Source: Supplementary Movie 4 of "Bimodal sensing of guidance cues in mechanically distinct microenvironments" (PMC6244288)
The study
The authors print narrow lines or grids of type-I collagen on soft or stiff polyacrylamide gels, to mimic aligned or crossed matrix fibres, and film human breast carcinoma cells on them with and without drugs that act on the cytoskeleton or on adhesion signalling.

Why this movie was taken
It is the myosin-inhibited condition on soft, one-direction lines. MDA-MB-468 cells are in 50 µM blebbistatin, which suppresses myosin II contractility; drugs were added 5-10 min before cells met the pattern and kept on throughout. The gel is soft (G' = 2.3 kPa). Greyscale is transmitted light, showing the cell; red is the fluorescently tagged collagen pattern, here horizontal lines. Single panel. Lines are 1 µm wide with 15 µm pitch, which serves as a scale. The printed clock (hours:min) runs from 00:00 to 01:58. Methods give one image every 2 min at ×20, but the file has 92 frames, so the exact frame interval is uncertain.

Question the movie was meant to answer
How do the cell's shape and its edges behave over time relative to the collagen lines when myosin II is inhibited on a soft gel?

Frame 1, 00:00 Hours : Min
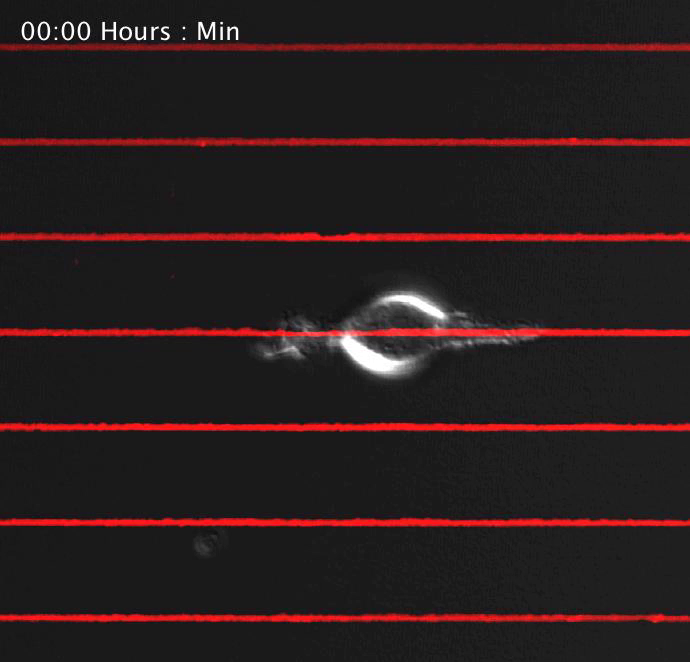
A single MDA-MB-468 breast carcinoma cell is attached to one collagen line on a gel soft enough to yield under cell forces. Its integrins can bind the 1 µm collagen strip, whereas the bare gel between strips should offer little adhesion. Normally, Arp2/3- and formin-driven actin assembly pushes the edge outward, integrin adhesions anchor it, and myosin II pulls on actin to tension the cortex, load adhesions and retract unsupported edges. Blebbistatin holds myosin II in a weakly actin-bound state, leaving actin assembly largely intact. The experiment therefore asks whether following an aligned fibre needs contractility, or whether protrusion confined by adhesion is enough.

The cell is already polarised along its line, spanning roughly 45 µm tip to tip, so alignment is present under the drug, though one frame cannot show how it arose. The body, about 17 by 13 µm, remains thick and rounded, as its bright refractile flanks indicate, and reaches neither neighbouring line. The two ends differ: one tapers into a slim extension hugging the collagen, while the other carries irregular, thin, ruffle-like lobes that spread several micrometres over non-adhesive gel. Those lobes are probably actin-driven protrusions lacking firm anchorage; which end leads is not yet clear.

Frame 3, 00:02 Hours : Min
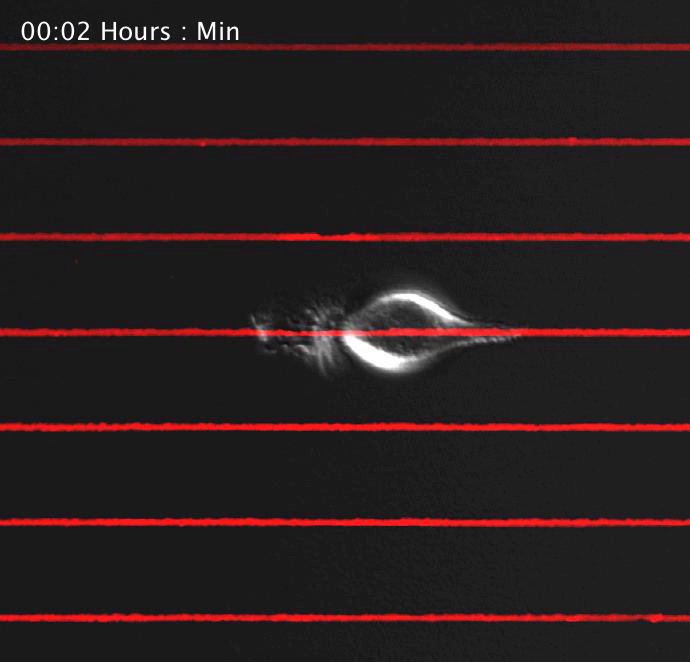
The cell is remodelling its two ends in opposite ways, which suggests that the lobed end is the front and the tapered end the rear. The tapered end draws in by about 3 µm along the collagen over two minutes, and the shoulder where it met the body smooths into a continuous cone. The rear can therefore shorten with myosin II suppressed, probably through adhesion release, membrane tension and elastic recoil, although residual myosin activity cannot be excluded.

At the lobed end, thin branching folds give way within a minute or two to new ruffles, including transverse ridges beside the body. These ruffles now span roughly 11 µm across the line, up from about 7 µm, yet the farthest reach shows no net advance. Fast turnover without a lasting foothold fits ongoing actin assembly on gel that offers few integrin anchors. The body hardly moves, so this is not yet clear migration.

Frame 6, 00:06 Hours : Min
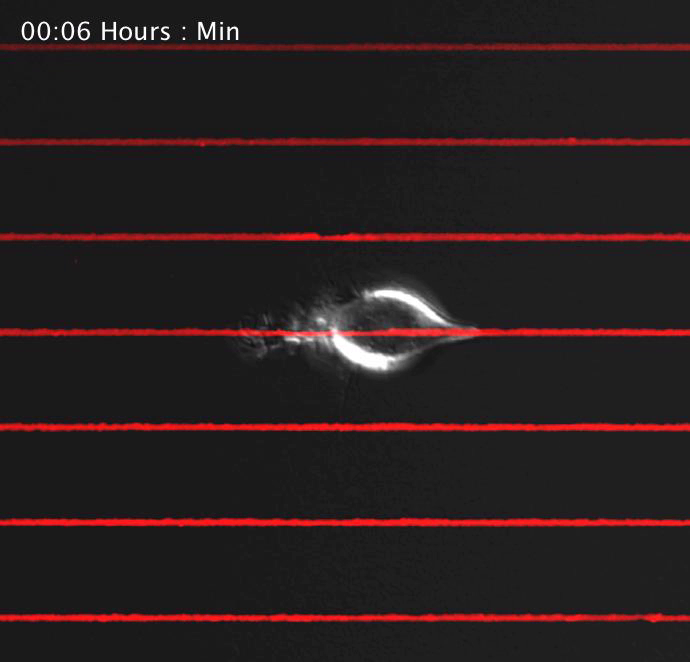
The cell has begun to translocate along its collagen line, supporting the assignment of the lobed end as front. Over four minutes the body shifts about 2 µm toward that end and the ruffling tip advances by a similar amount, while the tapered rear draws in steadily by about 7 µm, leaving a short cone. Rear shortening therefore outpaces frontal advance and the cell becomes more compact. The steady withdrawal suggests progressive adhesion release rather than one abrupt snap; membrane tension and frontal pull could drive it with myosin II suppressed, though residual contractility remains possible.

The front keeps replacing its folds, passing through looped ruffles at the tip, and protrusive activity now spreads onto the forward shoulder. There the refractile rim breaks up on one flank, suggesting local thinning into a lamella, while a faint thin process or sheet edge appears beside the opposite flank. Lateral protrusion thus persists over bare gel, probably weakly anchored, while net displacement follows the collagen.

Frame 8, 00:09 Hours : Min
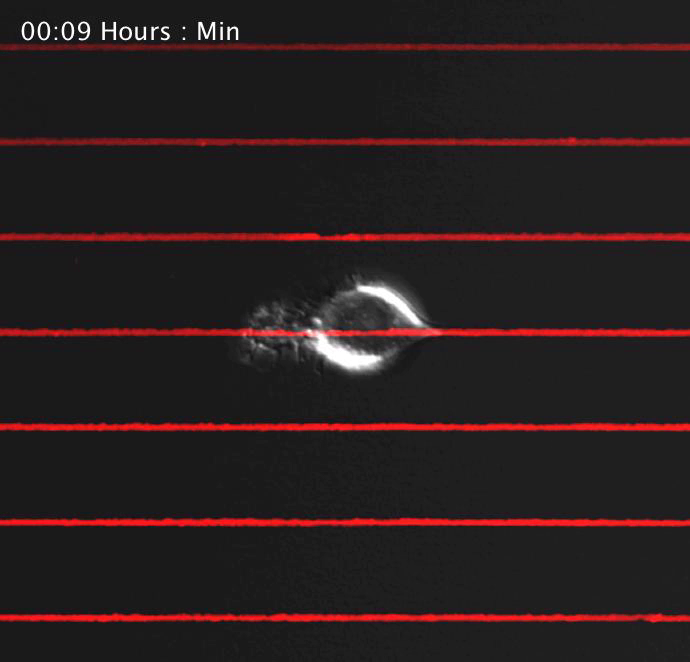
The cell is pulling its body and rear toward an almost stationary front. Over about three minutes the rear tip slides roughly 6 µm along the collagen and the body follows by about 3 µm, while the ruffling tip gains almost nothing. The cell shortens to about 32 µm. Body and rear move little at first, then both speed up, so the two are probably coupled: rear adhesions release, and stored tension carries the body forward along the line. Membrane tension, elastic recoil or residual myosin activity could supply that force; the frames cannot separate them.

The front is redistributing rather than extending. Its patchy folds now spread on both sides of the line, about 11 µm across, as the body closes in behind them. Actin assembly evidently continues, but the sheet over bare gel is probably poorly anchored, so widening gives no forward progress. The faint process beside the flank has not persisted, consistent with a transient protrusion.

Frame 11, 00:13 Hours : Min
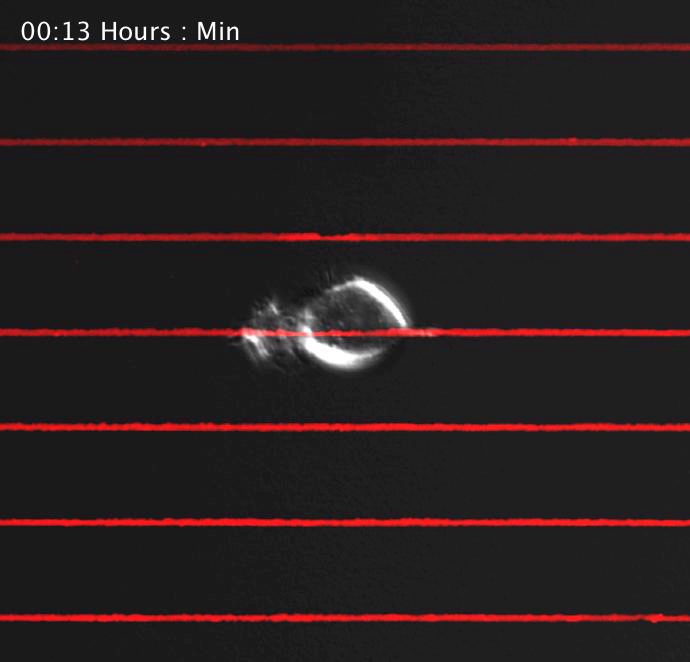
The cell is still drawing its body forward along the collagen, but its rear attachment has stopped sliding. The back of the body retreats steadily by about 3 µm while the tail tip stays nearly fixed, so the cone rounds off and leaves a thin tether about 4 µm long on the line. Residual integrin adhesions probably hold that tip as cortical and membrane tension round up the body. Incomplete adhesion release is plausible with myosin II suppressed, although untreated cells also leave retraction fibres.

The body's forward edge gains about 1.5 µm, mostly in the first minute, then almost stops against a front with no clear net advance. Ruffles there keep turning over: bright folds gather near the collagen at the tip, and fine ridges flicker along the forward shoulder. The front still spans about 11 µm across the line. Actin-driven protrusion over bare gel therefore persists, but it still has not converted into lasting forward extension.

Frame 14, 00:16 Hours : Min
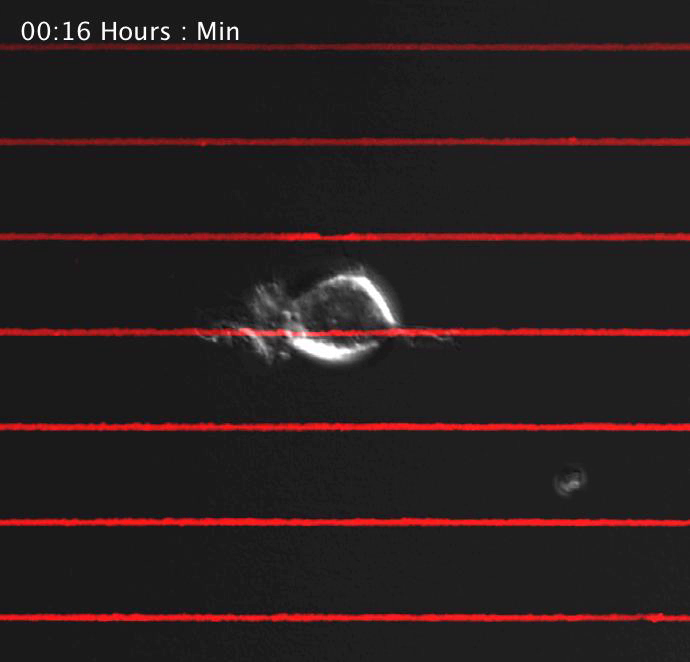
The cell has switched from gathering itself to extending at both ends along its collagen line, lengthening from about 32 to 41 µm in three minutes. The front finally gains ground: a narrow protrusion advances about 6 µm in two bouts separated by a pause, while the body follows by only about 2 µm. Actin assembly probably drives this advance, with new integrin contacts on collagen giving it purchase. The lateral ruffles behind it keep changing over bare gel without reaching neighbouring lines. The thick body also slides about 1 µm sideways off the line toward one of those neighbours, so its two ends stay on collagen while the body leans over bare gel.

At the rear, the thin process grows about 3 µm away from the body, mostly in the first minute, then becomes irregular and ruffled. This corrects my earlier view of it as a passive tether: a retraction fibre should not lengthen past its former tip, so the rear probably protrudes as well. This need not be an effect of myosin II inhibition, because the lone vehicle-treated cell on soft lines in the same study also keeps ruffling arms at both ends. Fine spikes on the body flank suggest filopodia-like protrusion there too.

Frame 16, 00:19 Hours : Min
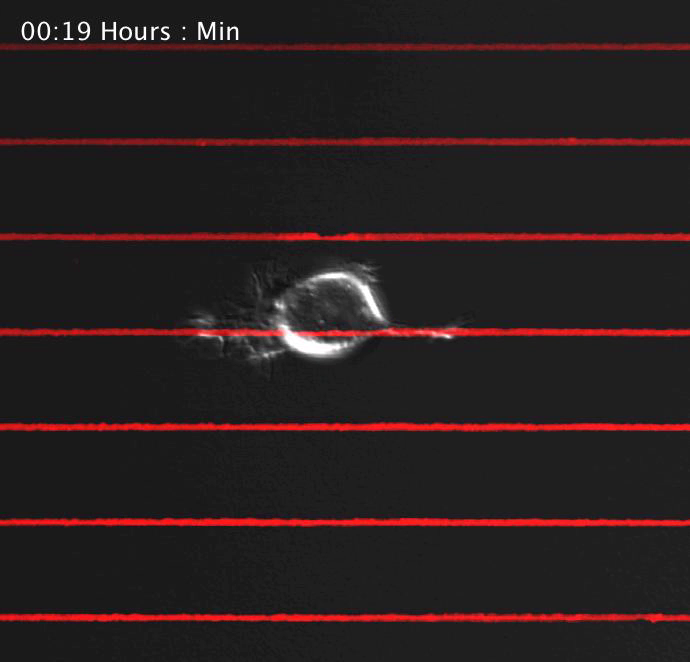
The cell is spreading a thin sheet at its front while both ends keep growing along the collagen, so it now spans about 45 µm. The front first broadens without net forward gain. Its tip then advances roughly 2 µm along the line, as the compact folds give way to faint, separated ridges spanning about 17 µm across it. This suggests a flatter, actin-driven lamella, which still stops short of the neighbouring strip. Broad reach over bare gel with lasting progress only along the line fits adhesion, rather than protrusion, setting the direction.

The body follows steadily by about 2 µm and leans a further 0.5 µm or so to one side of the line, yet the rear process lengthens to about 13 µm. Its tip first forms a small ruffle beside the collagen and then extends about 1.5 µm beyond its starting point, with fine projections, supporting active rear protrusion rather than passive trailing. Spikes on the rear shoulder become longer and tufted. Weak myosin-dependent polarity could permit these dispersed spikes, but two-ended growth along the line also occurs in the study's vehicle-treated cell on soft lines, so it is not evidence of lost contractility.

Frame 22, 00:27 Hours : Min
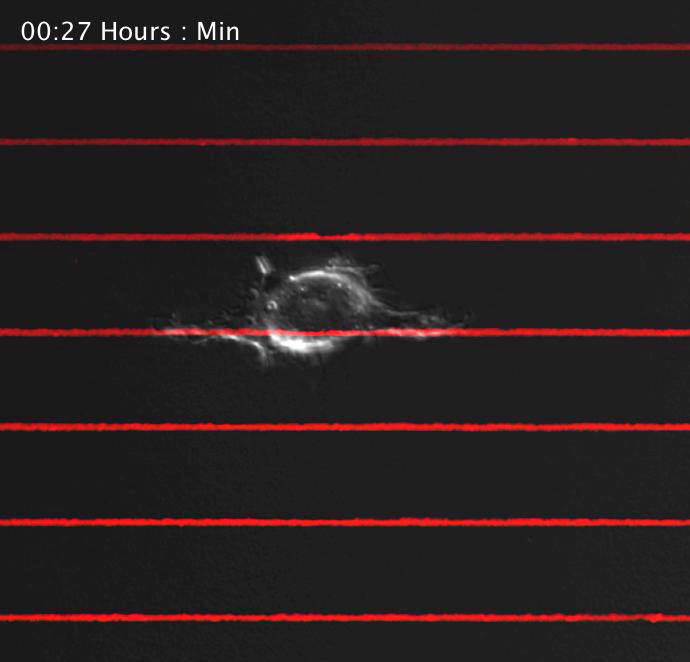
The cell is flattening and elongating along its collagen line, reaching about 49 µm. The front tip advances roughly 5 µm in small steps, while the rear tip only fluctuates around its earlier position and the body follows by about 1.5 µm. Over bare gel, the wide front ridges break up and rearrange. By the end, most forward protrusion hugs the collagen, leaving an oblique fold and a short stub near the forward shoulder. Lateral edges there are probably lost for want of integrin anchorage, while those on collagen persist. The thick body, which began centred on the line, now lies about 3 µm to one side of it with no visible foothold on the next strip, so its sideways lean is not a pull from that strip; asymmetric spreading of the body is a possible cause.

The rear changes most after about 00:23: its bright refractile rim fades, faint sheet-like ridges appear beside the line, and by 00:27 a frayed cone joins the shoulder to the rear process. The rear body is therefore probably thinning into an actin-driven lamella. With protrusion at both ends, the front–rear contrast weakens. Low cortical tension under blebbistatin could permit this flattening, but spreading on adhesive collagen alone might also contribute.

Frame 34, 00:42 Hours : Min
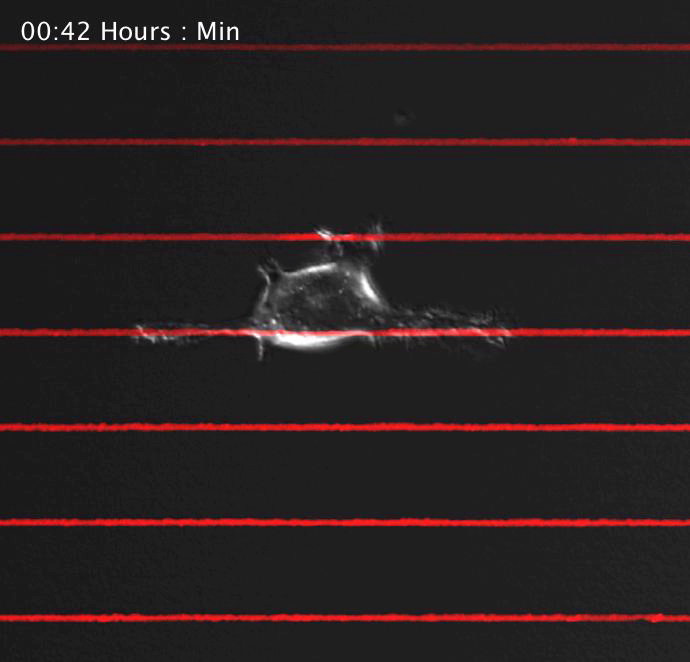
The cell has reached a second collagen line while stretching further along the first. A thin spike from its rear shoulder crosses the bare gel and reaches the edge of the neighbouring strip at about 00:32-00:33, but falls back by 00:35. A branched protrusion from the same shoulder crosses again by about 00:37, this time overlapping the strip, and from 00:38-00:40 it ruffles there. By 00:42 two tufts sit on that strip roughly 9 µm apart, probably held by new integrin contacts. Processes on the opposite flank at 00:29 found no strip and vanished within minutes. Bare gel therefore hinders protrusions without stopping them: actin assembly probes sideways repeatedly, and a foothold on collagen, rather than a first touch, probably decides which probes last.

Along the original line the cell lengthens to about 60 µm. The rear gains about 7 µm, mostly after 00:32, as a ruffling band, against about 4 µm at the front, so "front" and "rear" no longer predict behaviour. With opposed ends the body barely translocates. Its dome becomes angular with straighter, partly concave edges, suggesting membrane and cortex stretched between anchored points; membrane tension or residual contractility could do this.

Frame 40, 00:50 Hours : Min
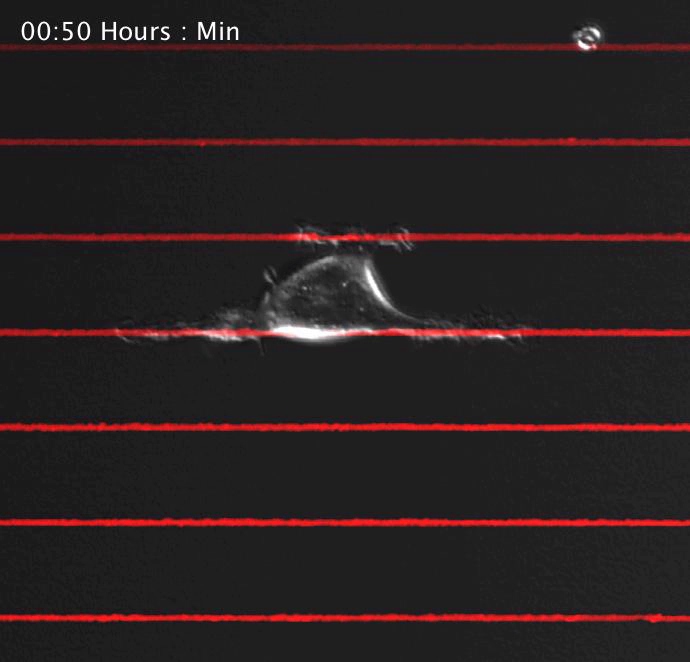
The cell is turning its foothold on the second collagen line into a lasting attachment, while still elongating along the first. One tuft initially overshoots the strip onto bare gel, then folds onto it by 00:46. The ruffles next spread both ways along the strip, fastest between 00:46 and 00:48, from about 11 to 19 µm. Contact guidance is thus re-established locally with myosin II suppressed, probably because actin-driven edges persist where integrins bind collagen.

On the original line the cell reaches about 66 µm. The end nearer the bridge gains ground mainly before 00:46, the other after 00:48, suggesting independently regulated protrusion. Ruffles also build beside the body, while a tuft on bare gel swells and largely withdraws.

The bridge-side flank stretches into a smooth concave arc, and the body's opposite bulge flattens, consistent with tension between both strips from membrane, cortex or residual contractility. The other shoulder rounds off as its spike shrinks, so that earlier corner was not stably anchored.

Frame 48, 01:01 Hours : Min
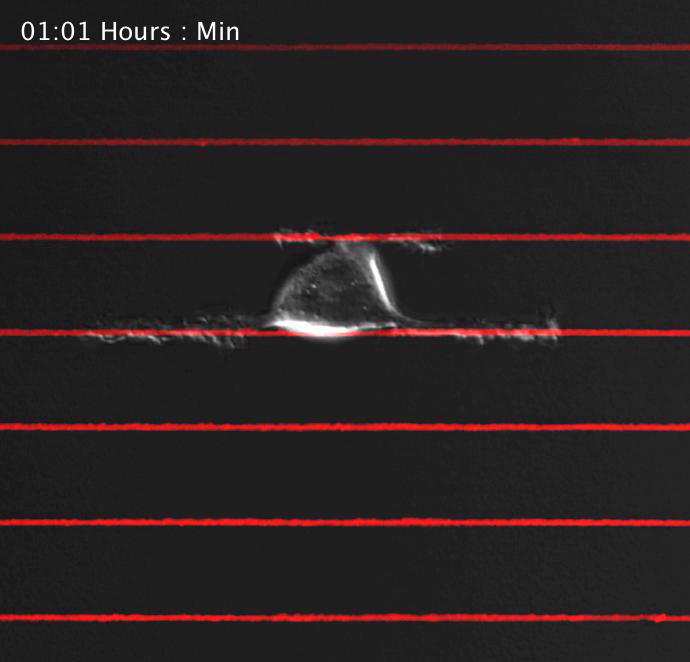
The cell is consolidating a two-strip attachment, growing four arms that each follow collagen. On the original line it lengthens from about 66 to 75 µm: one arm gains about 5 µm, first in a burst at 00:52-00:54 and then in smaller steps, while the opposite arm stalls until 00:55 and then gains about 4 µm. The arms' differing timing supports locally regulated protrusion. On the second strip the ruffles spread fairly steadily both ways, from about 19 to 27 µm.

Side tufts on bare gel still appear and vanish within a few minutes, so adhesion probably selects which actin-driven edges survive.

The body moves closer to the second strip by roughly 1-2 µm, its apex nearly meeting the collagen. The ruffles and spike on the far shoulder disappear by 00:54, leaving a smooth arc with a sharp corner at the original line, and the bridge-side flank straightens and steepens. This fits tension between the two attachments, borne by membrane and cortex or residual contractility; spreading onto the second strip could also draw the body over.

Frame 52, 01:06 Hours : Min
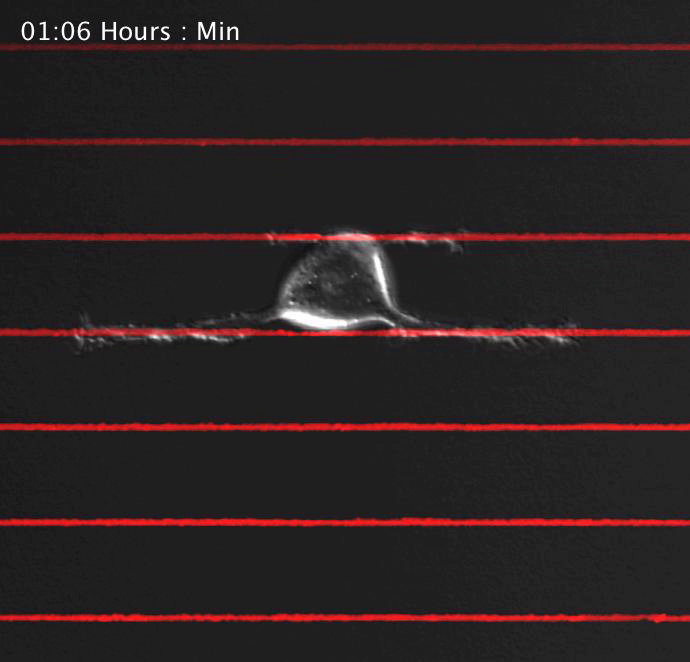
The cell is shifting its body from the original collagen line onto the second strip, while its arms stay on both. The body moves across by roughly 1.5 µm: its apex, which had nearly met the second strip, now overlaps it as a broader, rounded, refractile cap, and the underside that bulged over the original line clears it. The body is left joined to that line by drawn-out corners, one prolonged into an oblique strand after ruffling beside the arm. Adhesion and spreading on the second strip probably draw the body over, with membrane and cortical tension rounding it up; residual contractility is not excluded.

The arms still lengthen, so the transfer does not require the original anchorage to retract. The original-line span grows from about 75 to 79 µm, one end gaining mostly after 01:05. The second-strip span grows from about 27 to 31 µm, mainly before 01:03, then largely stalls. A tuft that strays over bare gel at 01:02 does not last, again consistent with adhesion-selected protrusion.

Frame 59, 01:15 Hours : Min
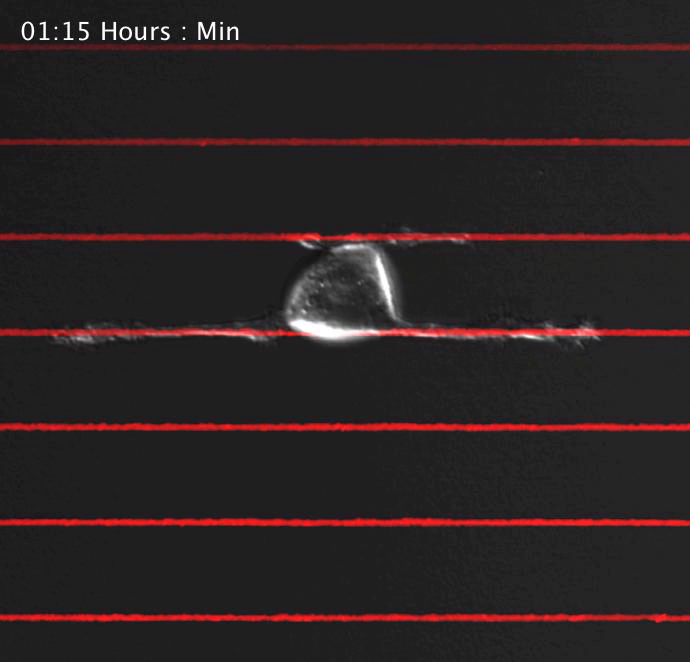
The cell is reversing the body transfer: its body falls back about 1.3 µm toward the original collagen line, so my earlier reading of a progressive shift onto the second strip was premature. The underside closes its gap to the original line by about 01:12 and then bulges across it, while the apex leaves the second strip mainly after 01:12, staying joined by a thin neck.

One second-strip arm withdraws about 5 µm, fastest at the end, and crumples into a folded loop partly off the collagen; the other holds or gains slightly. That span drops from about 31 to 27 µm. The original-line span grows from about 79 to 86 µm, one end gaining early and the other after 01:12. The cell thus seems to be in a tug-of-war between strips, probably favouring the line with more integrin contact as anchorage on the other weakens. Membrane and cortical tension could pull the body back with myosin II suppressed, though residual contractility remains possible.

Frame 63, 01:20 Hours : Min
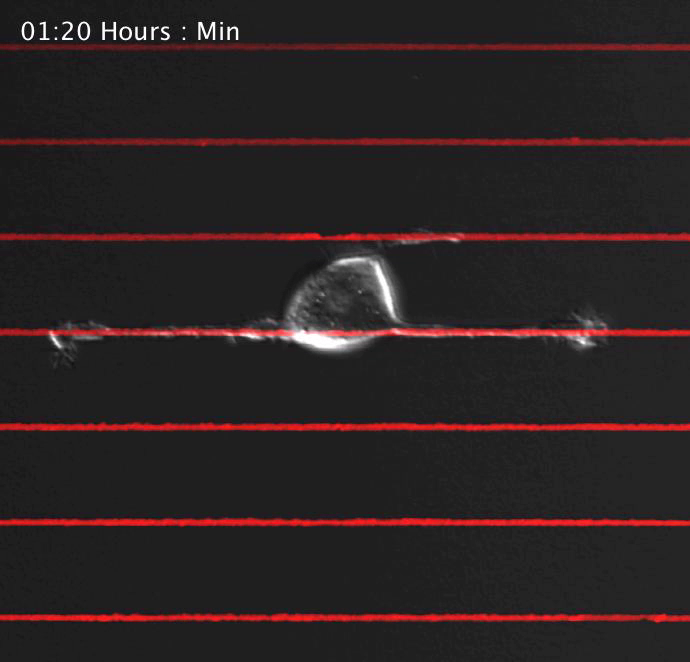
The cell is losing its second-strip foothold, supporting the earlier reading of a tug-of-war won by the original line. The loop into which one arm had crumpled comes off the collagen by about 01:16, shrinks to short spikes by 01:18 and is gone by 01:19, leaving only the other arm, whose tip also slips back by about 1 µm. The body apex draws away by roughly 2 µm, mostly after 01:18, while the underside bulges further across the original line. The arm's detachment thus precedes the faster recoil, but its last remnant disappears during that recoil. This fits failing integrin anchorage releasing stored tension, although the pull of the body could equally have helped strip the arm off. Membrane and cortical elasticity could suffice, though residual contractility remains possible. Faint strands still joining body and strip are probably retraction fibres.

On the original line the span barely grows, from about 86 to 88 µm. Both tips flare into spiky, mobile tufts reaching several micrometres over bare gel, and ruffles return near the body. Actin protrusion therefore continues, but most of it is now probing sideways with little forward gain.

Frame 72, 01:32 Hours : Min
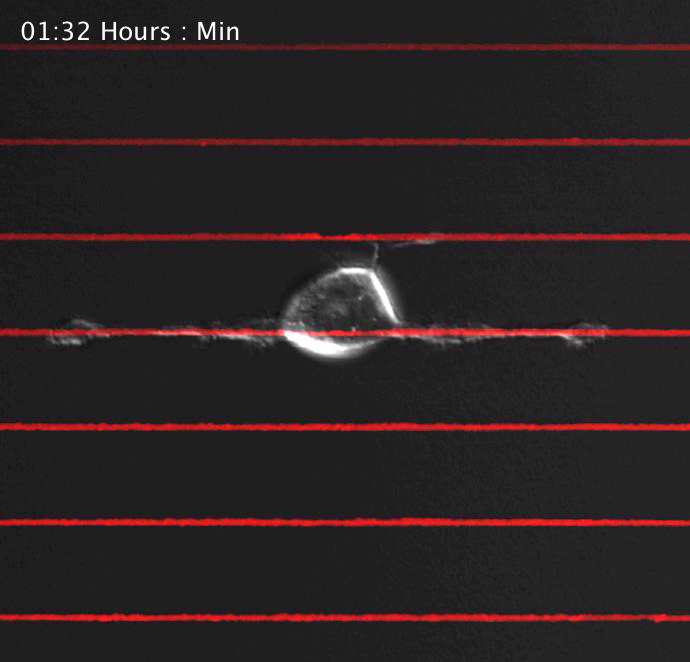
The cell has largely detached from the second strip and is settling back onto its original collagen line. Its apex withdraws by about 1.8 µm in twelve minutes, slower than the preceding recoil, while the underside bulges about 1 µm further beyond the original line. The remaining second-strip arm thins and loses about 3 µm. It now connects to the body's angular corner through a taut strand about 4 µm long, probably a tether whose surviving integrin contacts resist cortical and membrane tension, with residual contractility still possible.

On the original line, the span stalls near 88-89 µm and the tip tufts fold back toward the collagen, so their reach over bare gel was again temporary. Ruffling on the arm opposite the hooked tuft starts near the tip at 01:25 and appears progressively closer to the body by 01:32; the other arm ruffles along its length too. This could be ruffles travelling inward or successive local actin assembly. Protrusive activity therefore continues without lengthening the cell, suggesting that elongation may be nearing a limit set by membrane supply or tension.

